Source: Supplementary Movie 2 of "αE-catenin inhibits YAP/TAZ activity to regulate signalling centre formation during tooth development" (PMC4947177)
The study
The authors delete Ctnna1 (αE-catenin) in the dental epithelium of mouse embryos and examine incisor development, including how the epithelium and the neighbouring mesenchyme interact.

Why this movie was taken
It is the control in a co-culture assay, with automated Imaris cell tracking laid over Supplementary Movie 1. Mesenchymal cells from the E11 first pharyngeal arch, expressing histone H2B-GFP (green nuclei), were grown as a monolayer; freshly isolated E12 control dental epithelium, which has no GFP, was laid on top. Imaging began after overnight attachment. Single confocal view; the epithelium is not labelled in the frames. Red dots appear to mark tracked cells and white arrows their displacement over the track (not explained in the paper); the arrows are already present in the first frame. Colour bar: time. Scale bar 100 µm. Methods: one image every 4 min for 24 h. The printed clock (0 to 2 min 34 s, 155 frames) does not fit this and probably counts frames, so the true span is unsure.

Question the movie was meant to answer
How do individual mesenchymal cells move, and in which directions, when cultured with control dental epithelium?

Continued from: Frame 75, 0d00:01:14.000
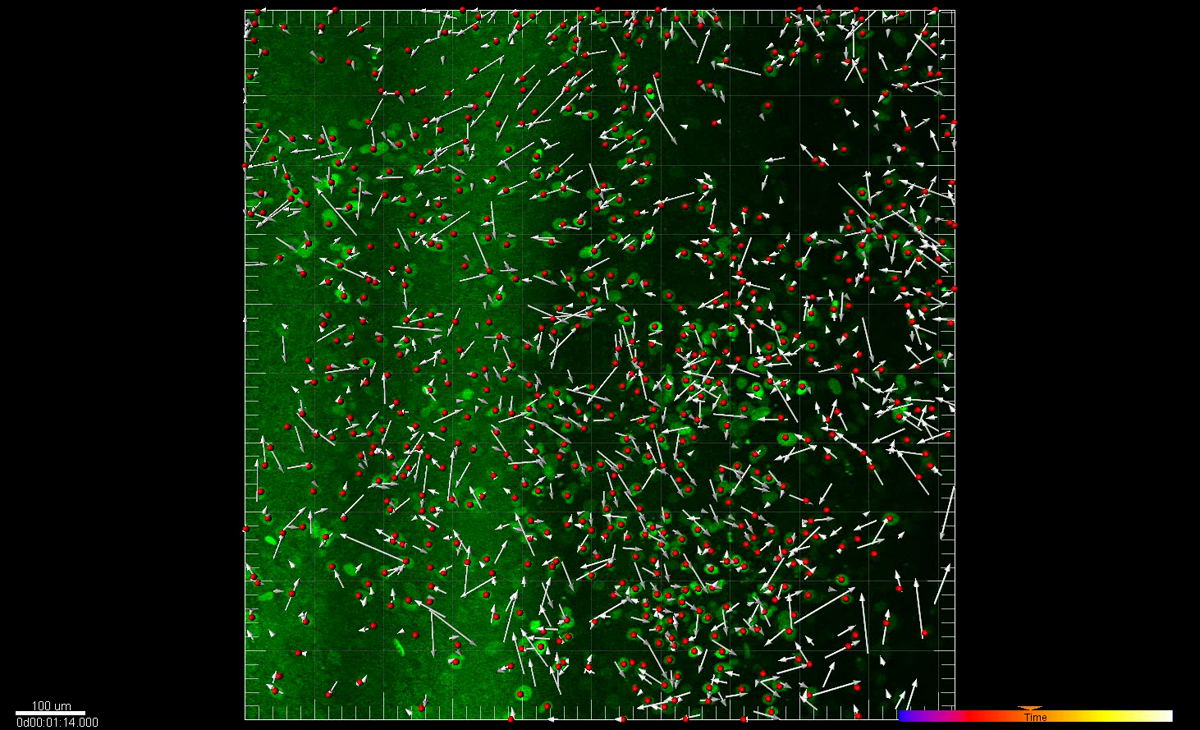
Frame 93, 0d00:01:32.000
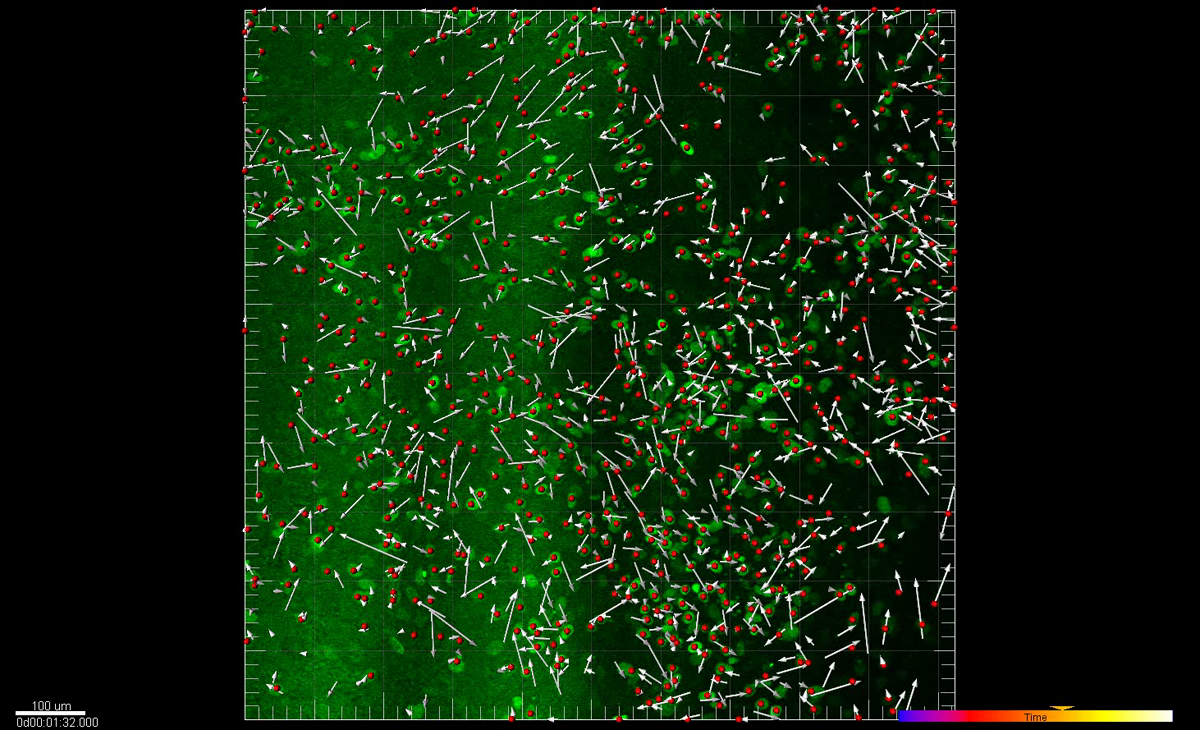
A mesenchymal-layer cell in the upper middle leaves its place and migrates through the layer. Its compact, very bright, elongated nucleus begins moving at about 1:16 and travels some 90 µm downward and to the right, past several nuclei that hardly shift. At about 9 minutes a frame this averages roughly 0.6 µm/min, with a quicker start. It carries a smooth outline throughout and does not divide, so this is movement of an intact cell, again missed by the dots.

Ordinary cells crawl in bouts separated by pauses. The nucleus at the lower right of the crowded region that was heading outward shifts another 15-20 µm early in this interval, then stays put, as expected when a cell must rebuild adhesions before pulling again. It also loses its dot while still visible, so tracking can end without the cell stopping or dying. At least six cells divide meanwhile; one in the upper middle condenses by 1:22 and separates its daughters at 1:26.

The slender bar-shaped nucleus in the lower left never splits. It gradually broadens into a dimmer, grainy oval in the same place, which favours an intact nucleus relaxing from a stretched or condensed state over death or division. The sparse upper patch remains largely open, giving no sign of a shared response to the epithelium.

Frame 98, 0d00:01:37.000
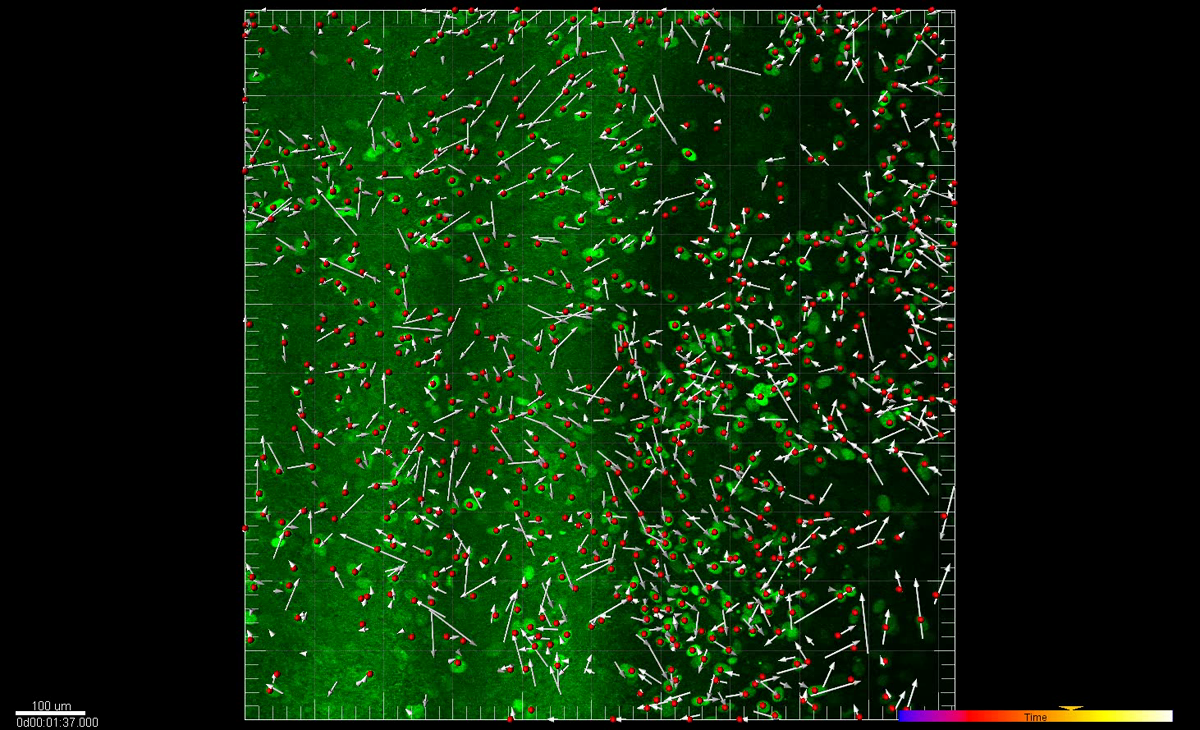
One cell travels far faster than the rest of the layer. Its compact, bright nucleus comes into view at the lower left edge and moves nearly 50 µm inward, covering most of that distance in three frames and then slowing as it comes among other nuclei. At about 9 minutes a frame this is a little over 1 µm/min (about 3 at 4 minutes), several times the usual crawl here. A weakly attached cell could slide this fast before gripping the substrate or meeting neighbours, and a different motile cell type or a cell carried by fluid would look alike, so this is not clear evidence of a directed response. It carries no dot, so the tracking misses the quickest mover here.

Most other clear nuclei shift by less than a nuclear width; the tracked ones typically move about 3 µm. One dim cell in the left half, just below mid-height, condenses its chromosomes at about 1:33, lines them up by 1:35 and separates two daughters at 1:36, so division continues in cells that do not travel. The sparse upper patch stays open and the crowded region does not tighten.

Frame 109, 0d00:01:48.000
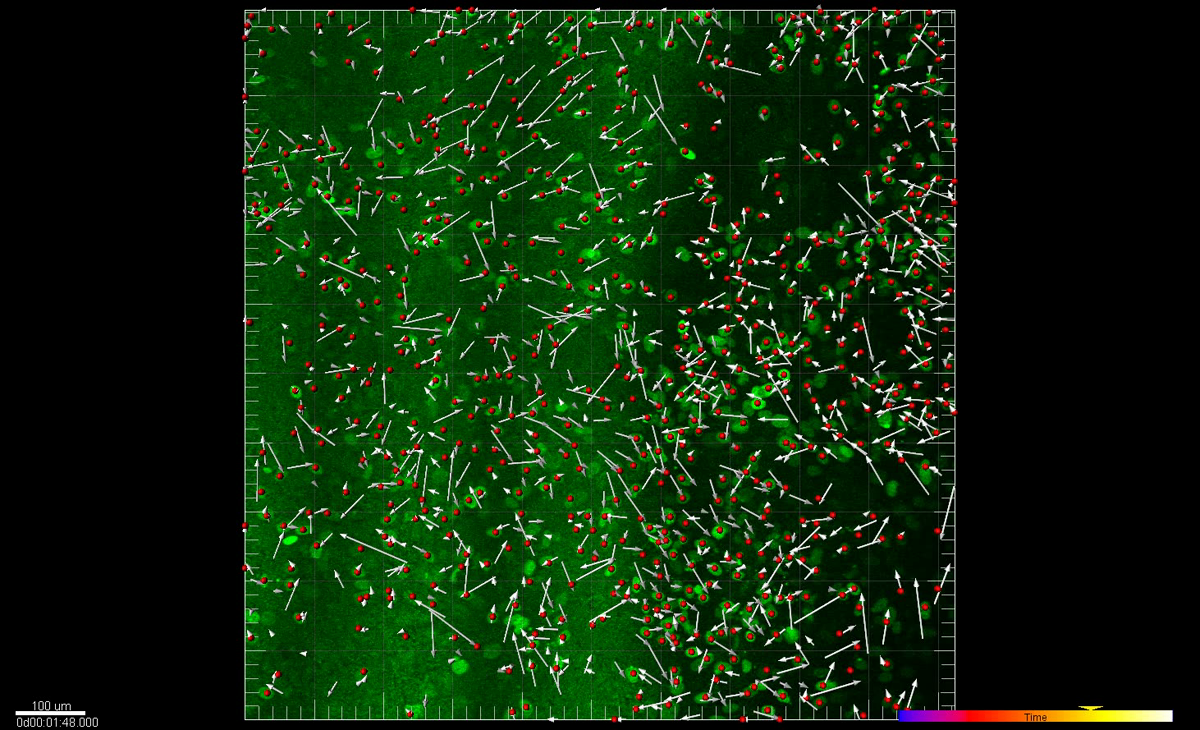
The fast cell slows and pauses among other nuclei. Its bright nucleus advances roughly another 25-30 µm inward over the first five or so frames, then stops and drifts back by about 10-15 µm beside a dimmer neighbour. It was probably stopped by new adhesions or by contact with the neighbour. In neural crest, from which much facial mesenchyme derives, such contact can make cells disassemble adhesions, turn and move away (PMC5988567). The nucleus stays a smooth oval and does not fragment, which weakens the earlier idea of a dying cell carried by fluid, though its brightness leaves its chromatin state uncertain.

Most other clear nuclei stay within about one nuclear width. One near the lower left border stays in place after losing its dot, so again a track ends without the cell leaving. Near the upper right, a large dim nucleus condenses at 1:43, forms a long plate and splits into two daughters at 1:47, showing a full mitosis in four frames.

The sparse upper patch stays open and the crowded region does not tighten, so there is still no visible layer-wide response to the unseen epithelium.

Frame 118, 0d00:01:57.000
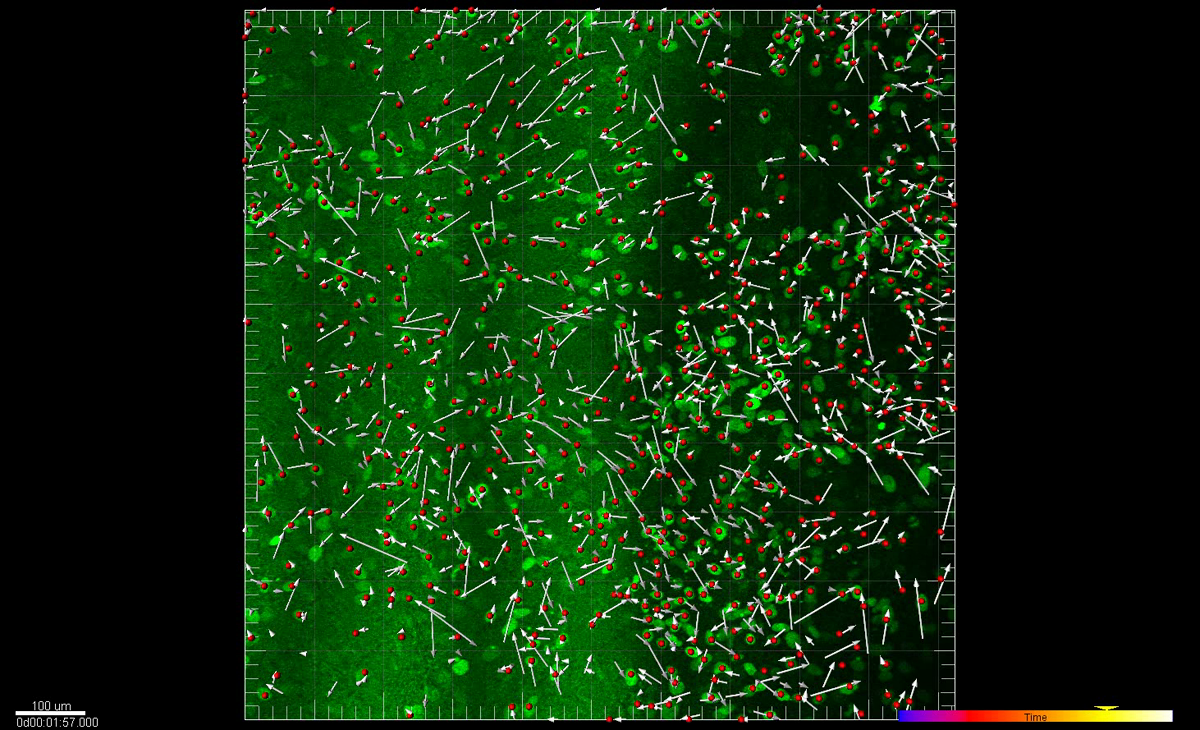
The fast cell has reversed rather than settled, so the earlier note called its arrest too soon. Its bright nucleus backs away from the dimmer neighbour by about 25 µm toward the edge it came from, mostly in the first three to five frames, then wavers there. At about 9 minutes a frame that is under 1 µm/min, while the neighbour stays put. Retreat after contact fits contact inhibition of locomotion, known from neural crest cells. Recoil from a failed adhesion, or fluid moving a loosely attached cell, could look the same, and the cell membrane is unseen.

Near the upper right edge, one of two touching bright nuclei breaks into several small, very bright pieces at about 1:50-1:52, some of which gather on its irregular, lobed partner. Condensed fragments that do not form two matched sets fit a dying cell, whose debris a neighbour may be taking up; no death marker confirms it.

Other cells divide in the same period. In the right-hand cluster a nucleus condenses at 1:52 and separates two daughters at 1:56, and at least two more split in the left and centre. Elsewhere most clear nuclei stay within about one nuclear width, and the sparse upper patch stays open, so no layer-wide response to the epithelium appears.

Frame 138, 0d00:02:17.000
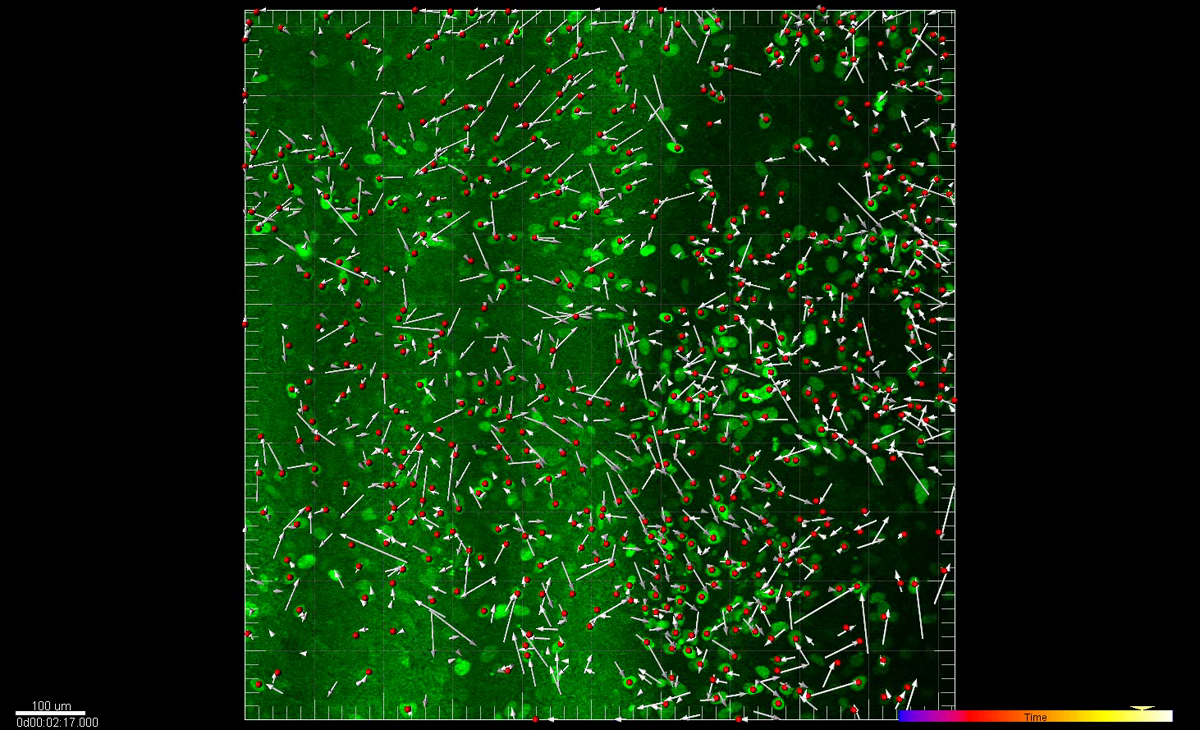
The fast cell moves in again, meets a large neighbour and passes to its far side. Its bright, narrow nucleus travels nearly 50 µm inward, mostly between 2:01 and 2:05, and rests against a broad oval nucleus for some eight frames, over an hour at about 9 minutes a frame. The two then overlap briefly, and by 2:16 the narrow nucleus lies beyond the neighbour, which keeps its broad shape and its place. Contact therefore delays this cell without sending it back, which weakens contact inhibition of locomotion as the sole explanation. Crossing over or under a neighbour fits a weakly attached or highly motile cell. Their shapes differ enough that a swap of identities during the overlap is unlikely, though not excluded.

Most other cells are far less mobile. A round, undotted nucleus near the lower left border and a labelled one in the left-hand half hardly move, probably held by stable adhesions and neighbours. At least two cells divide; one in the left half condenses at 2:02 and separates at 2:06.

The irregular, lobed bright body at the upper right persists with small bright fragments clinging to it. Chromatin that stays condensed and broken this long fits a dead cell or engulfed debris, not mitosis. The sparse upper patch stays open and the crowded region does not visibly condense, so no layer-wide gathering toward the unseen epithelium appears.

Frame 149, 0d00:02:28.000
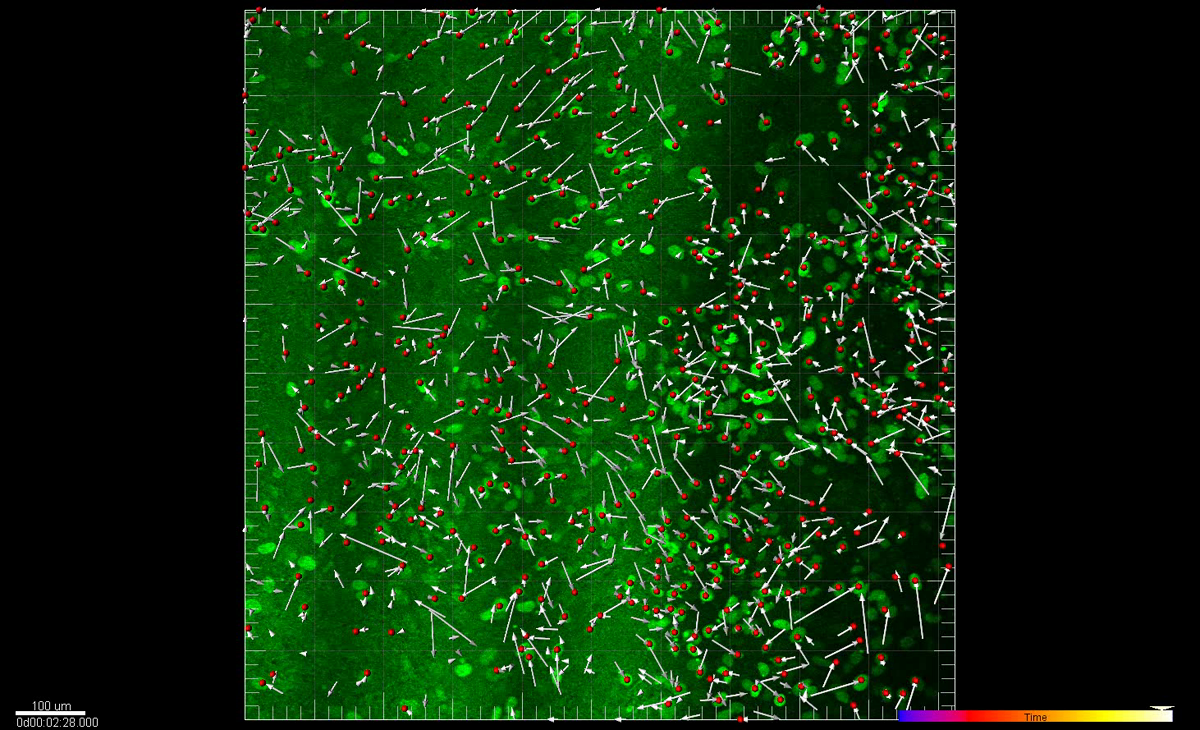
The fast cell turns round and crosses back outward, so it has gained no lasting hold. Its bright, narrow nucleus leaves the far side of its large neighbour, skirts it and heads toward the left border, ending some 90 µm from its start after seven frames, with a single step of about 40 µm near 2:22-2:23. At about 9 minutes a frame it averages roughly 1.4 µm/min and peaks near 4, many times the usual crawl, while the neighbour hardly moves. It then slows and keeps edging outward, slightly dimmer and rounder. Such bursts fit a cell whose grip fails and re-forms, or a different, more motile cell type; fluid moving a loosely attached cell remains possible, but its reversals beside still neighbours make steady flow unlikely.

At least three other cells divide. On the right, below mid-height, and in the left half, two nuclei that had condensed earlier part at 2:18, and near the upper right a cell condenses at 2:20 and splits at 2:24.

Most remaining clear nuclei stay within about one nuclear width, probably held by adhesions and neighbours. The sparse upper patch stays open and the crowded region does not visibly tighten, so there is still no visible layer-wide gathering toward the unseen epithelium.

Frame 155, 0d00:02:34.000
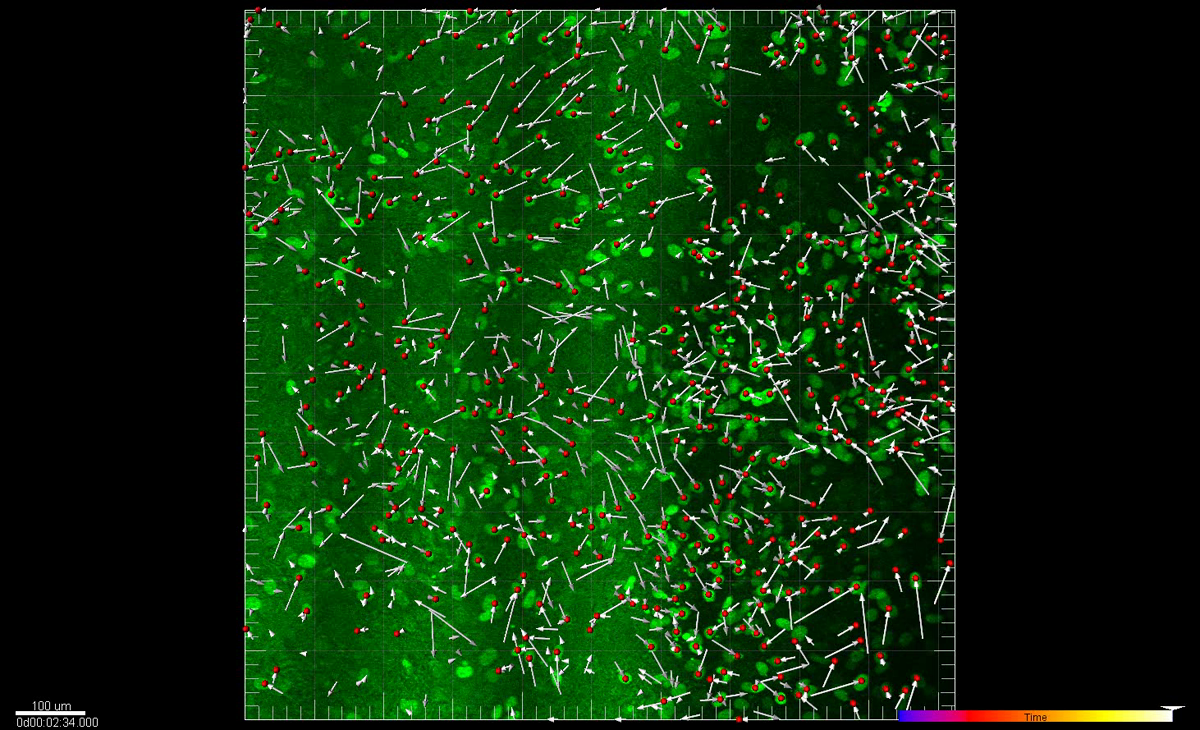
The fast cell moves on across the left border and leaves the field at about 2:30, while most cells hold their places; tracked nuclei typically shift 3 µm. In the crowded region two nuclei break up: one, already misshapen, breaks into small bright pieces, and below it another releases a cluster of bright specks. Neither forms two matched daughter sets, so both are probably dying cells. No clear anaphase is seen in these last frames.

Over the whole movie, these cells have crawled in bouts, divided repeatedly and occasionally died. Headings are shared among near neighbours, most clearly in the upper middle, where tracks run about 20 µm obliquely down and left. This alignment fades over roughly 200 µm, as contacts or local cues would produce, and there is no single target. The crowded centre has not gained nuclei and the sparse upper patch remains open. The right side has changed more: the lower right corner, nearly bare at first, now holds more nuclei, with tracks running inward from the lower edge, and a row of elongated nuclei lines the upper margin of the gap beside the right border. Part of this is faint nuclei becoming brighter, so it is only suggestive of local ordering.

Normal epithelium could guide cells locally, but with its position unseen, attraction or repulsion cannot be judged from this control alone; a matched comparison with αE-catenin-deficient epithelium is needed.

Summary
In tooth development, dental epithelium and mesenchyme instruct each other; known epithelial signals include Fgf, Bmp, Shh and Wnt. Here, E11 mesenchymal cells with H2B-GFP nuclei form a layer with unseen control epithelium on top. Overnight attachment preceded imaging, so early responses may have been missed. If the 155 frames span the stated 24 h, each is about 9 minutes; the many mitoses, three to five frames from loose chromosomes to anaphase, fit this better than 4 minutes. Most cells crawl slowly and in bouts, typically 7-8 µm in 20 frames, with quicker movers near 0.2-0.4 µm/min. About 50 divisions are visible, from 0:01 to 2:24, more in the first third than later, though the spreading glow may hide some. A few cells fragment as dying cells do, near the upper right at 1:50 and in the crowded region by 2:30. A few unlabelled cells with small, bright nuclei move much faster: lower left at 0:28-0:33, upper middle at 1:16-1:32, and lower left again from 1:33 until it leaves at 2:30. The sparse upper patch stays open and the crowded centre does not condense; the lower right corner partly fills.

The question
Partly. With control epithelium, mesenchymal cells mostly make short, intermittent moves and a few travel farther. The shifts at 0:25-0:42, the move and pause at 1:14-1:32, and the fast cell's bursts at 1:33-2:23 show this. Near neighbours tend to share headings: upper-middle tracks run obliquely down and left by about 20 µm, many near the right-middle border point inward, and those in the lower right corner run upward. The alignment fades over about 200 µm, with no single target. The movie does not show whether the epithelium attracts or repels these cells, because its position is unseen. The legend of the companion raw movie says these cells condense around it; the nuclear counts here show no clear layer-wide gain in density, only possible ordering of nuclei beside a gap on the right. Tracks miss the fastest cells and lose visible nuclei. The time scale is uncertain, and the αE-catenin-deficient comparison is not shown here.

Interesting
First, the layer keeps dividing while it crawls. Plates and separating daughters make this clear, and I am sure of it. New cells could raise density without any migration, so division must be counted before calling a denser patch a condensation. A cell-cycle reporter, or blocking division, would separate the two.

Second, a few small, bright nuclei move in bursts of about 1-4 µm/min. One near the lower left approaches, passes and leaves a neighbour (1:33-2:30). I am fairly sure of the path, unsure of the cell type. Macrophage and membrane markers, with tracer beads for flow, would test whether these are immune cells, loosely attached mesenchyme or drifting cells.

Third, neighbours share track headings without a layer-wide direction. Local guidance or cell contacts could align them. I am fairly sure of the pattern, unsure of its cause. Labelling the epithelium and blocking Fgf or Semaphorin signalling would test this.

